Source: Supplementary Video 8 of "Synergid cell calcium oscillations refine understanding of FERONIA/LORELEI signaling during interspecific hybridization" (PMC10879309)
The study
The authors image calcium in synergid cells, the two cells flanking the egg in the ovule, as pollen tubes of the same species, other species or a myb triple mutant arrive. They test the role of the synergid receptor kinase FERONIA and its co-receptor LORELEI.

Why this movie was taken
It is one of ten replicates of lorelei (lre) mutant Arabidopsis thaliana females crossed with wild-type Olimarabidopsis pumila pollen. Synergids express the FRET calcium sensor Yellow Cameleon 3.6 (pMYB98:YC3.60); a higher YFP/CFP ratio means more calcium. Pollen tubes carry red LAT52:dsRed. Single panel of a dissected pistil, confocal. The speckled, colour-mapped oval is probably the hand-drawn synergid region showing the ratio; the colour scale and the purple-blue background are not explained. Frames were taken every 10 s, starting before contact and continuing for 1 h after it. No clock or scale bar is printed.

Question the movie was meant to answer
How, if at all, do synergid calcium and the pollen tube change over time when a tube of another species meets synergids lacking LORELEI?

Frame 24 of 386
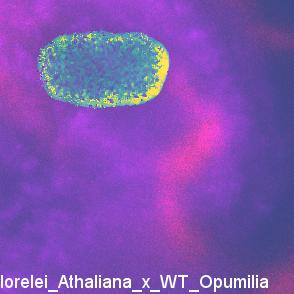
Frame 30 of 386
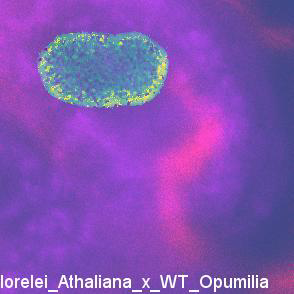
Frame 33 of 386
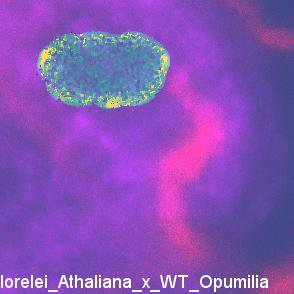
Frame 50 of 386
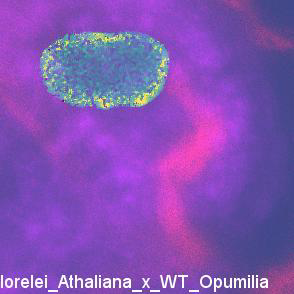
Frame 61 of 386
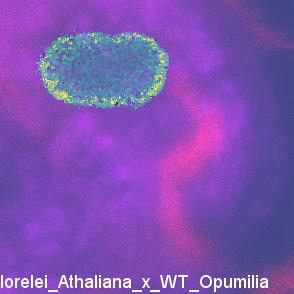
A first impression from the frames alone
Repeated calcium-like pulses persist without LORELEI but stay confined to the tube-side pole. Seen: saturated YC3.60 crescents return to the same pole (frames 23-24, 89, 100, 148, 172, 188, 232, 254, 331 among others). The rise grades inward and never strongly involves the far half, even in the largest event at 172, which is almost gone by 174. Known: in A. thaliana self-crosses, tube contact starts synergid calcium oscillations that depend on FERONIA and LORELEI activity. Inference: entry at the pole may survive without LORELEI while regular pacing, or regeneration of the signal along the cell, is lost. That would separate a trigger step from a propagation step. One ovule and a foreign tube leave natural variation and species mismatch open.

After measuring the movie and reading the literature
Weak tube-side calcium pulses remain without LORELEI
In one ovule lacking the co-receptor LORELEI, small irregular calcium-like pulses appear at the end of the synergids facing a foreign pollen tube and fade along the cell, as normal pulses also tend to do, so this movie does not show that LORELEI is needed to spread the signal.

The tests that would decide this claim could not be run: other replicates, raw ratios, a calcium-insensitive sensor and unpollinated lre ovules are not available. Everything below rests on one ovule per cross.

Pulses are real in this movie. In the lre ovule receiving an O. pumila tube, bright ratio crescents return to the end facing the tube and last a few frames. At the largest, frame 172, near strips rise about 73 display units, the middle 27 to 39 and most far strips 3 to 17; interior pixels rise too. Seven events pass a strict threshold and the lre self-cross gives none. Of the ten frames originally named, two pass strictly and seven match a loose list, which itself contains noise (55 upward, 24 downward excursions). Image shift and dsRed beside the pole do not follow the pulses. Intervals are more irregular than in both wild-type movies at the loose threshold (CV 0.61 against 0.28 and 0.40), but not at the strict one.

The proposed meaning, that LORELEI is spared for triggering but needed for propagation, is not supported. Tube-side crescents appear in both wild-type movies and in Fig. 2E, and a review describes oscillations starting at the micropylar pole. In the wild-type ovule with the same foreign pollen, the far-to-near slope drops from 0.52 to 0.11 while the pole keeps pulsing. Mid-cell spread in lre (0.27) is within wild type (0.23 and 0.42). In the one fer ovule early transients spread (far slope 0.33).

Some results go the other way. The lre far slope (0.05 [0.01,0.08]) is the lowest of the four ovules with events. At matched display amplitude the far rise is 0.005±0.003 (n=23), against 0.033±0.004 in wild-type self (n=24) and 0.015±0.011 in wild type x O. pumila (n=9, overlapping). A weaker source alone would not predict a gap at matched amplitude; separate colour scales, clipping and a fading far end might. Nor is every event pole-first: a late wild type x O. pumila event is mainly at the far end, and the wild-type burst and fer flash fill the cell.

The paper very likely plots this ovule: the lorelei trace in Fig. 3C peaks near 24 and 57 min, where this movie's two largest events fall. It calls the oscillations attenuated. I found no measurement along the cell. What remains new is one spatial profile: in this ovule, residual pulses keep the tube-side polarity. The cause of the weak far response is untested.

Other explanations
1) LORELEI needed to propagate or regenerate the signal, not to trigger it (first reader), about 10%. For: lowest far slope of 4 ovules with events; more irregular than both WT movies at the loose threshold. Against: mid-cell spread within WT range, late WT pulses nearly as confined, early fer pulses spread (1 of 1), lre self has no pulses (0 of 1). One ovule, so the needed replicate comparison was not run.
2) Ratio artefact at the dim rim (small CFP denominator, dsRed subtraction, motion), about 8% as the whole cause. For: brightest at the rim, pollen red is subtracted, 24 negative excursions at the loose threshold. Against: interior pixels rise, no correlation with dsRed or shift, lre self shows no crescents. Exaggeration of crescent brightness is likely. The decisive insensitive-sensor control is unavailable.
3) Mechanical calcium response to tube pressure, about 12%. For: the tube-side outline flattens (montage); the paper discusses deformation as a possible contributor. Against: no direct evidence; not tested.

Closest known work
PMC10879309 (source, opened): very likely the same ovule; amplitude plotted as attenuated, no analysis along the cell. PMC6358865 (opened by passages), nearest for polarity: reviews Iwano 2012, where tube arrival produces an oscillation at the synergid's micropylar pole that spreads to the chalazal pole; wild-type A. thaliana, no lre. PMC4160995 (opened by passages): reviews FER/LRE-dependent oscillations (Ngo 2014, Denninger 2014); no spatial lre data. PMC11169409 (opened by passages): fer/lre and polytubey; no synergid calcium in the passages returned. PMC4458842 (abstract opening only): LORELEI as FER chaperone and co-receptor. Ngo 2014, Denninger 2014 and Iwano 2012 not read directly. Left as new: only the along-cell profile of residual pulses in one lre ovule.

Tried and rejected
Repeated or spliced frames: none. Frame shift and dsRed bleed as cause: no correlation. Near-to-mid lag as a wave test: peak at 0 lag in the main and both WT movies at 10 s sampling, so spread speed cannot be measured. Autocorrelation: weak peaks at lag 7 in both WT movies, none clear in lre. lre x A. lyrata: opened and viewed; a tube-side patch at frames 1 and 60 and a far-end brightening near frame 280 are visible, but the tube is unlabelled, the overlay merges with tissue and strips were not measured. Not available: insensitive sensor, unpollinated ovules, other nine replicates, raw ratios, Supplementary Fig. 3B.

